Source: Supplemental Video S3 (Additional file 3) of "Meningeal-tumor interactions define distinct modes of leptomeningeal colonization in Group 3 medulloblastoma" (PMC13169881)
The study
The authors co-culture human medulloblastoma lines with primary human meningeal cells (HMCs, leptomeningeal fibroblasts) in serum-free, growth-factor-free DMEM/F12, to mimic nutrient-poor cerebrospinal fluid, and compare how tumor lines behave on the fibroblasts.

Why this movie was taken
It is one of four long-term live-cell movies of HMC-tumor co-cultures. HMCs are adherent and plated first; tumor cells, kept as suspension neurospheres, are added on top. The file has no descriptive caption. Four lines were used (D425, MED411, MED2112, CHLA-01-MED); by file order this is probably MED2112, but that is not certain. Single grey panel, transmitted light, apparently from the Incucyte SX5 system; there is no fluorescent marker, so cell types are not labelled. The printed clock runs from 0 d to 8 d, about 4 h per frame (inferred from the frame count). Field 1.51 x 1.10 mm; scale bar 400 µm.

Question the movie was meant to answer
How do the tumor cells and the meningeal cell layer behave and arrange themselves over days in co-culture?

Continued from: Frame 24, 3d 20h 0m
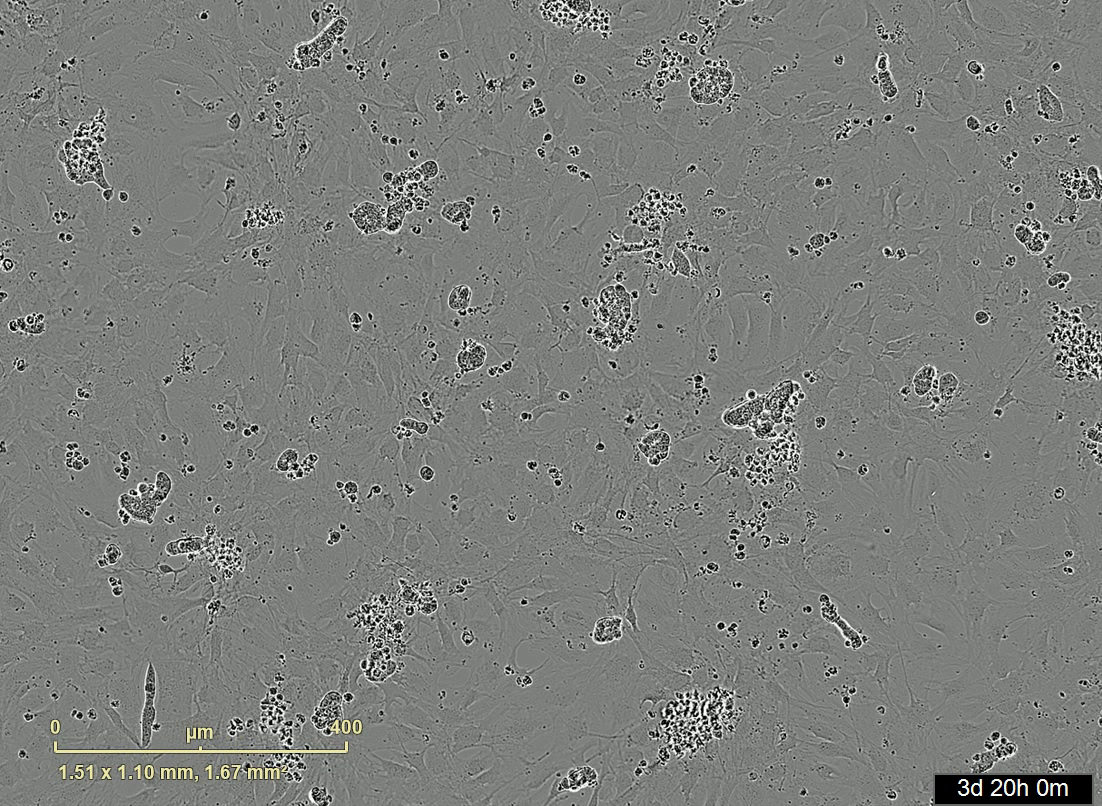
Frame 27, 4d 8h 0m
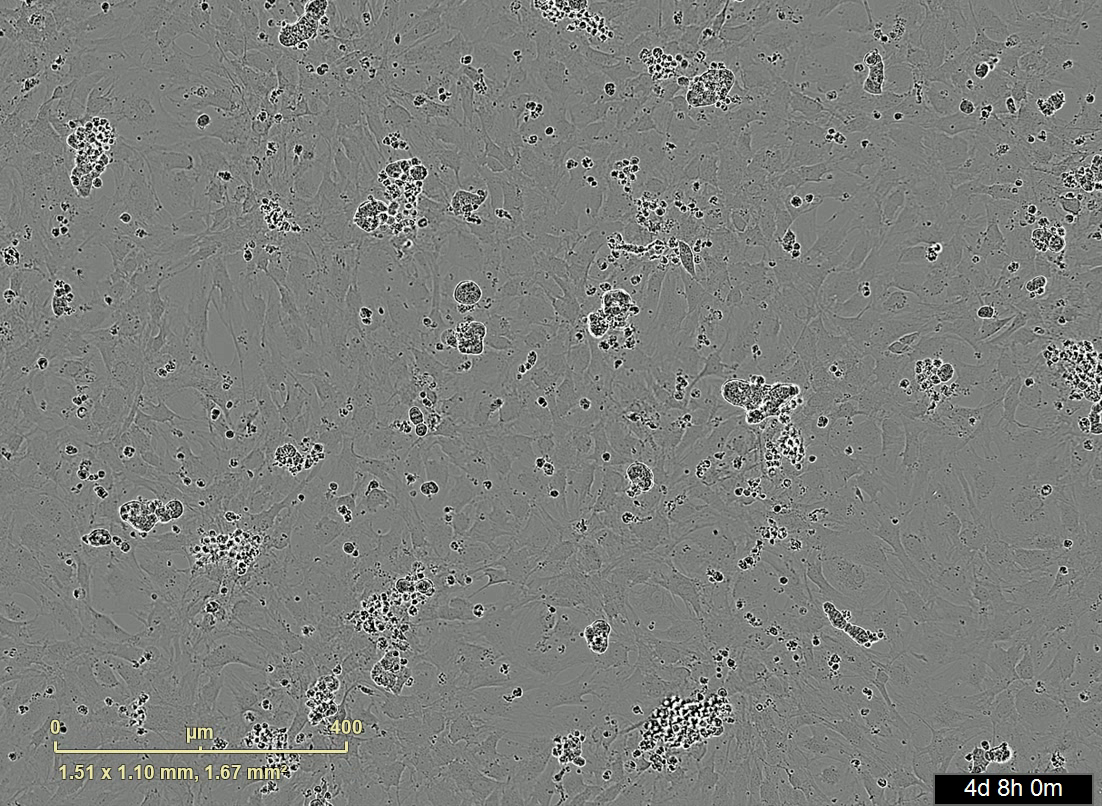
Loosening now reaches smaller tumor clusters, so size alone does not decide which ones hold together. The paired bodies left of the far-right mass, which I had cited as compacting, break into a knobbly group by 4 d 0 h, and the sphere at lower left turns granular. The short rod beside the left-hand loose patch is no longer distinct by 4 d 4 h. Failing cell-cell adhesion, from stress or death, probably contributes.

Strongly cohesive cells still contract. The fused central body draws into a rounded core by 4 d 4 h, then resolves into two smooth lobes with loose cells below, so fusion was not its endpoint. To its left, an oval cluster becomes a sphere about 40 µm across and lies closer to its neighbour. The band right of centre shortens its bend and thickens.

A smooth, roughly 120 µm spindle at lower left collapses by 4 d 0 h into an oval about 40 µm long with round cells beside it, and only separate round cells remain there by 4 d 4 h. It was probably a tumor cluster stretched between anchors that then released and lost cohesion. Fibroblasts keep covering most of the dish and changing shape. Freed tumor cells remain round, without clear invasion.

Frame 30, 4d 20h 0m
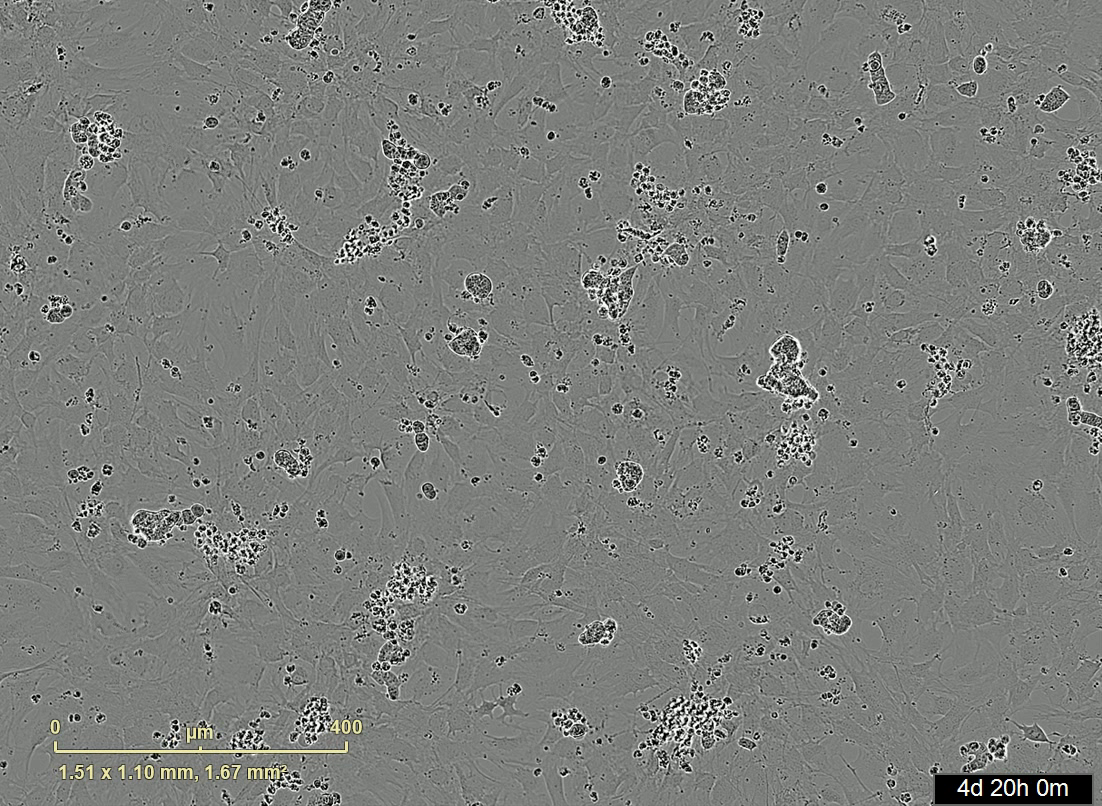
Tumor-cell cohesion looks like a changeable state rather than a fixed property of certain cells. The left-central cluster had kept a compact core about 45 µm across, but by 4 d 12 h that core has opened into a curved string of round cells reaching the loose patch to its left. The string then draws partly back and separates from the patch, so the cells are probably being pulled by moving fibroblasts or remaining neighbour contacts rather than steadily migrating. Adhesion may be failing through stress or death.

Other cells still contract together: the rod at lower right rounds up by 4 d 16 h, and a ragged upper-right cluster becomes a smooth, angular body. The band right of centre swings upright while its freed cells stay put, so the two are barely coupled.

The two-lobed central body spreads sideways, then becomes a pointed wedge with straight sides, suggesting anchorage under tension. A few dark, star-shaped cells, probably fibroblasts, reappear within a largely intact layer.

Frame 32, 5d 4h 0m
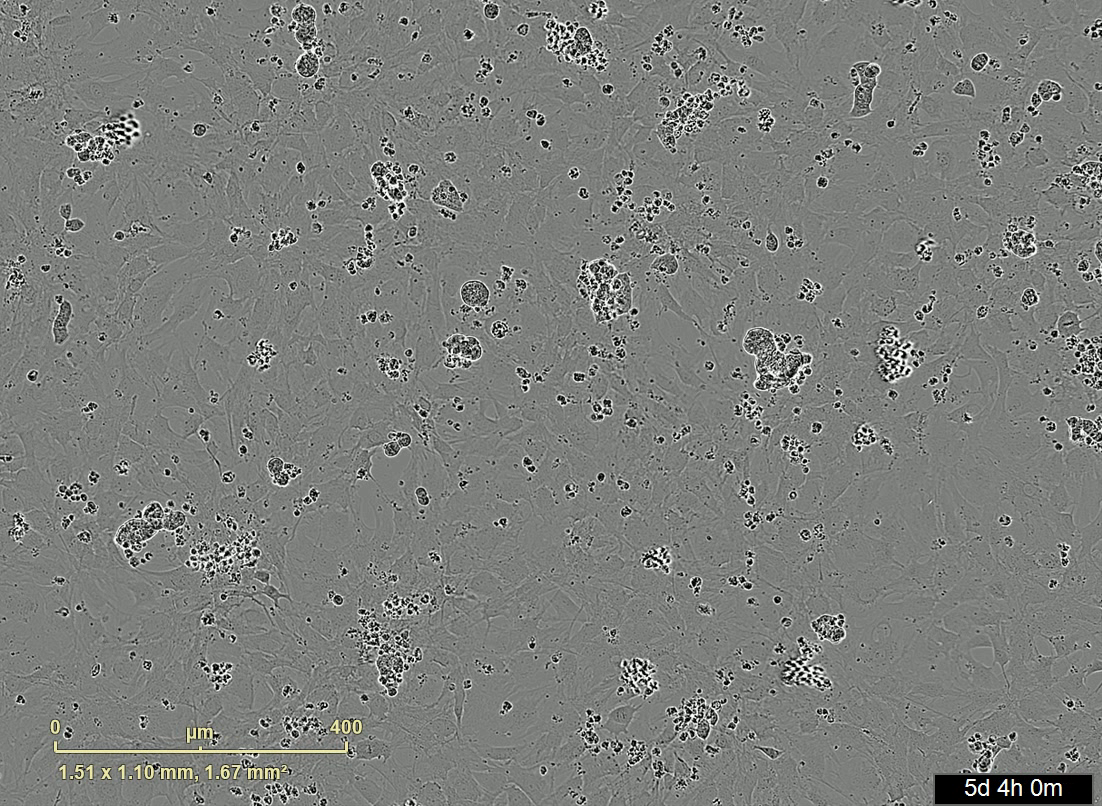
Between 5 d 0 h and 5 d 4 h many loose tumor cells change place at once, showing how weakly they are held to the fibroblasts. The string to the right of the banded body is replaced by a compact heap about 70 µm across, and another heap appears at lower right. The large bottom-centre patch shrinks, the left-central patch nearly vanishes, and scattered singles increase. Some heaps look streaked, probably because they moved or floated during imaging. The field shifts by about 15 µm in the same interval in all four co-cultures of the study, and in another of them the tumor cells are also widely rearranged, so plate handling and the flow it causes explain the jump better than migration; new positions need not reflect cell choice.

Most cohesive bodies, including the central sphere and the banded body, remain near their places. One exception, a sphere below centre, is gone, detached or broken up.

Cohesion had already been failing: by 5 d 0 h an oval cluster at bottom centre opens into round cells, and the central wedge loses its straight sides, ending as a grainy oval, so its anchorage was temporary. The fibroblast sheet stays largely intact, so its cells adhere far more firmly.

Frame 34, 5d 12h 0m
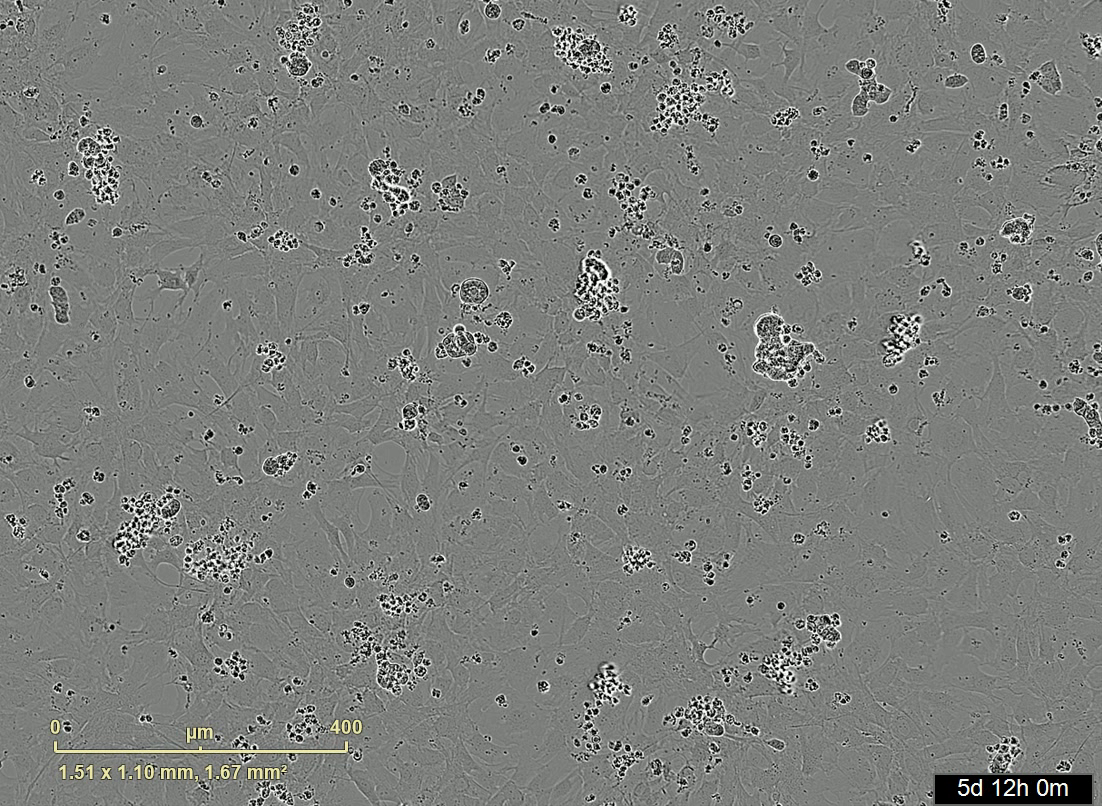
Cohesion keeps failing in the tumor clusters, including some that came through the earlier jump intact. The smooth chain at the upper left holds until 5 d 8 h, then opens within 4 h into round cells around a small core. The lower-left cluster loosens more gradually, becoming granular by 5 d 8 h and leaving mainly one compact sphere among separate cells by 5 d 12 h. Stress or death probably weakens these contacts, although viability remains unmeasured.

Loss of cohesion takes more than one form: the elongated upper-right body separates into several smooth lobes, so cells within each lobe still bind more strongly than the lobes bind one another. The central sphere and banded body persist.

No second widespread jump occurs, supporting a one-off disturbance. The displaced lower-right heap settles against its neighbour, while the heap beside the banded body still turns, so it remains loosely held. Star-shaped, probably fibroblast cells appear in different places within 4-8 h, but the surrounding sheet persists.

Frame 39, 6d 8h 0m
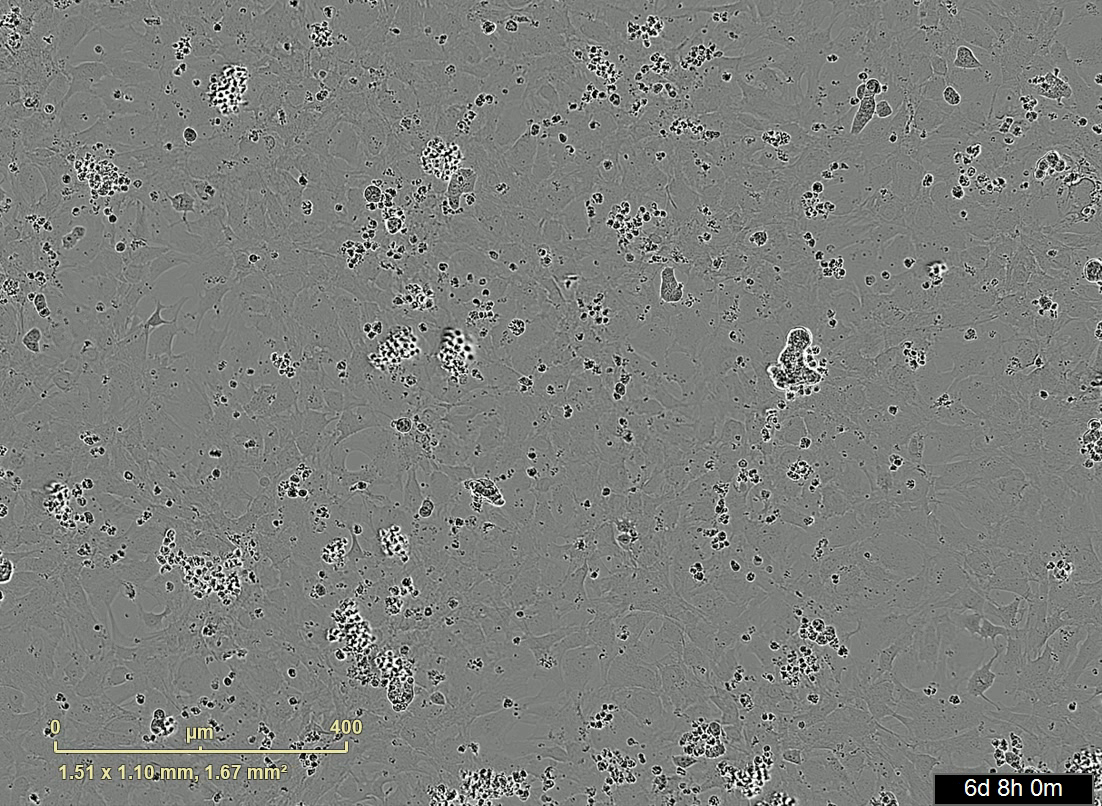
The loose tumor cells are displaced en masse again between 6 d 4 h and 6 d 8 h, so my one-off reading was wrong. Nearly half of the larger tumor bodies leave their places, against almost none in the 4 h before: the heap beside the banded body and the heap above centre go, the left arm of the lower-left patch is lost, and round-cell heaps appear elsewhere, including two side by side near the centre. The study's other co-cultures are disturbed in the same interval, with the same field shift of about 20 µm, so plate handling and medium flow probably moved them. The banded body stays near its place, as does the fibroblast sheet, so both are held more firmly.

Before this jump, the long-stable central sphere survives to 6 d 0 h, then opens into round cells by 6 d 4 h, while the knobbly cluster beside it packs into a smooth body. Even the most cohesive clusters can thus fail within hours, perhaps through stress or death, but neighbours do not share one fate.

The upper-right lobes mostly merge from 5 d 16 h into a tapered body with a small lobe beside it, so that separation was partly reversible and some tumor cells still bind and contract.

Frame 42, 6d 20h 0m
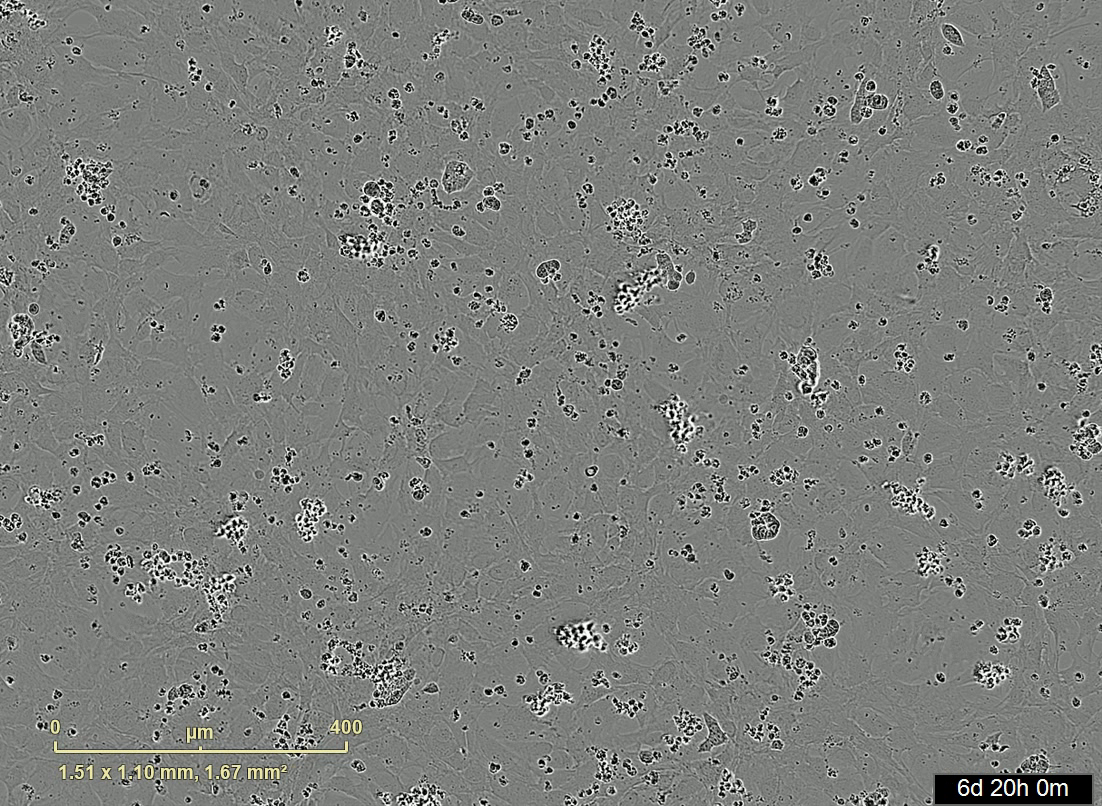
The tumor cells now show two strengths of attachment: loose heaps come away while several small, compact bodies hold. Most heaps barely move until 6 d 16 h, then many change place by 6 d 20 h. The paired heaps near the centre leave and new ones appear elsewhere; tumor cells in the study's other co-cultures move in the same interval, so handling and medium flow are again the likely cause. Above centre, a round-cell heap vanishes, yet the compact body beside it stays as an angular, roughly 45 µm patch. The tapered upper-right body also holds, and a lobed neighbour becomes angular. Their corners suggest local anchorage under tension, perhaps on fibroblasts or their matrix, so contact with the layer is not uniformly weak.

The banded body turns sideways by 6 d 16 h, then loses much of its mass, leaving a narrow, ragged remnant; its long stability was not permanent.

Near the bottom centre, two star-shaped cells, probably fibroblasts, contract beside a smooth gap by 6 d 12 h. By 6 d 16 h they have lost their dark, star shape, probably by flattening, while the gap, about 40 µm wide, remains; it is no longer distinct by 6 d 20 h. The sheet still remodels locally.

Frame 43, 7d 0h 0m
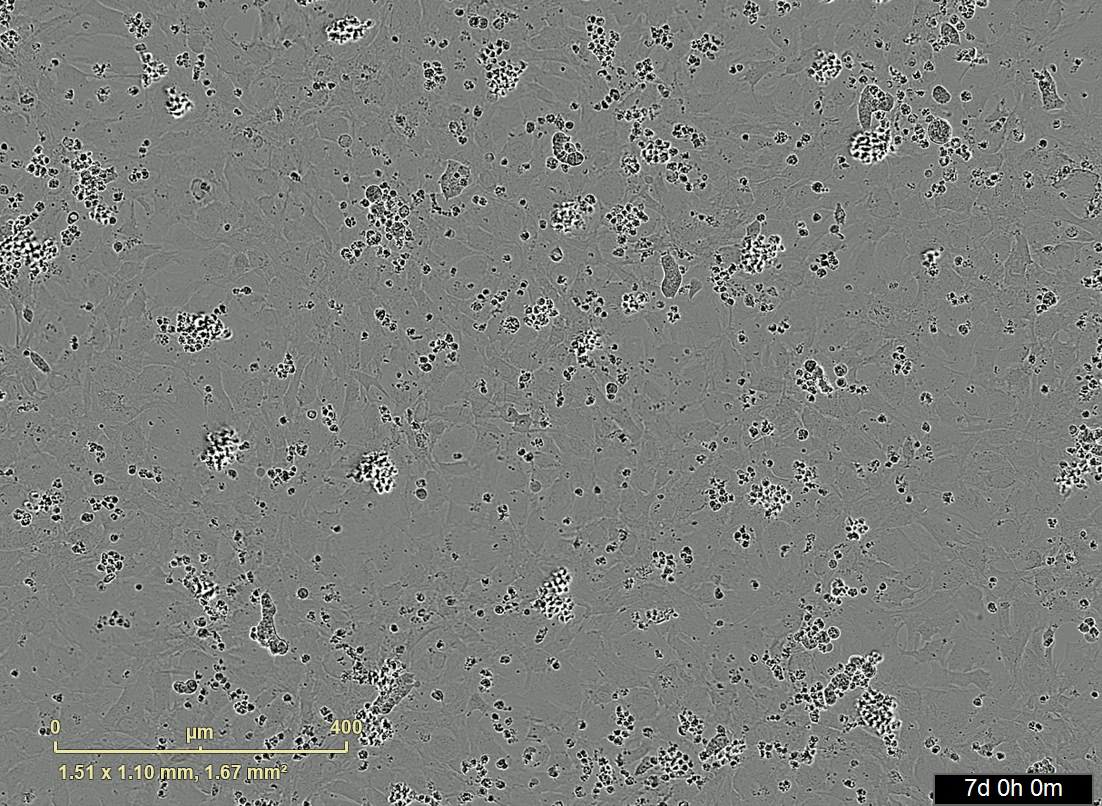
The loose tumor cells are displaced together once more, in the very next 4 h interval, so they now rest on the fibroblasts with almost no hold: about half of the larger bodies are no longer where they were. The heap above centre leaves, the one near the bottom centre shifts by about 65 µm or is replaced, and others settle elsewhere, including one against the tapered upper-right body and a large one at lower right. Medium flow or handling probably gathers them. Round cells cover about 14% of the field at 6 d 16 h, 16% at 6 d 20 h and 18% now, and this rise coincides with the two displacements, so the new heaps do not show growth.

The anchored bodies stay. The angular patch above centre and the tapered body keep their places, and near the centre a heap departs to expose a smooth, curved body about 60 µm long that was already beside it. Such bodies probably bind the layer or its matrix, but compactness does not guarantee anchorage: a rounded, lobed body of about 45 µm right of centre is gone, and an elongated body of roughly 85 µm appears at lower left.

The banded remnant stays but looks looser, with round cells around it. The fibroblast sheet remains largely continuous.

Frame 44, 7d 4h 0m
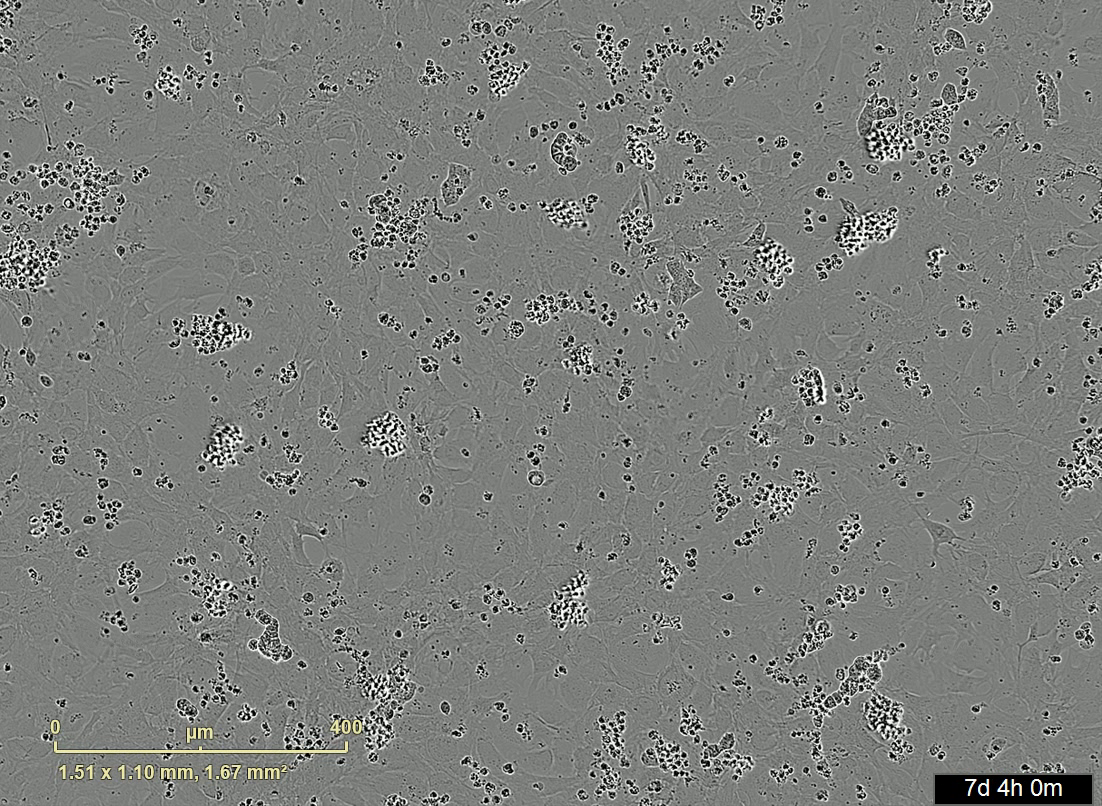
Some compact bodies are gaining a broader hold on the layer, supporting my idea that they anchor there. Near the centre, the smooth, curved body turns into a flatter, angular patch with pointed corners, widening from about 30 to 45 µm within 4 h; a small triangular cell beside it is no longer separate and may have joined it. Spreading under tension, probably through integrin-type contacts with the fibroblasts or their matrix, would explain this, although without a marker the patch could itself be contracted fibroblasts. The lower-left elongated body instead shortens and curls, so anchorage is not universal.

The loose tumor cells move less than in the last two intervals: many heaps stay or shift slightly, but one near the top edge leaves, and another about 80 µm across settles beside a spindle-shaped cell right of centre, again probably carried by medium flow.

Two slender cells above a central heap and a dark, star-shaped one at lower right, probably fibroblasts, become distinct within a persistent sheet.

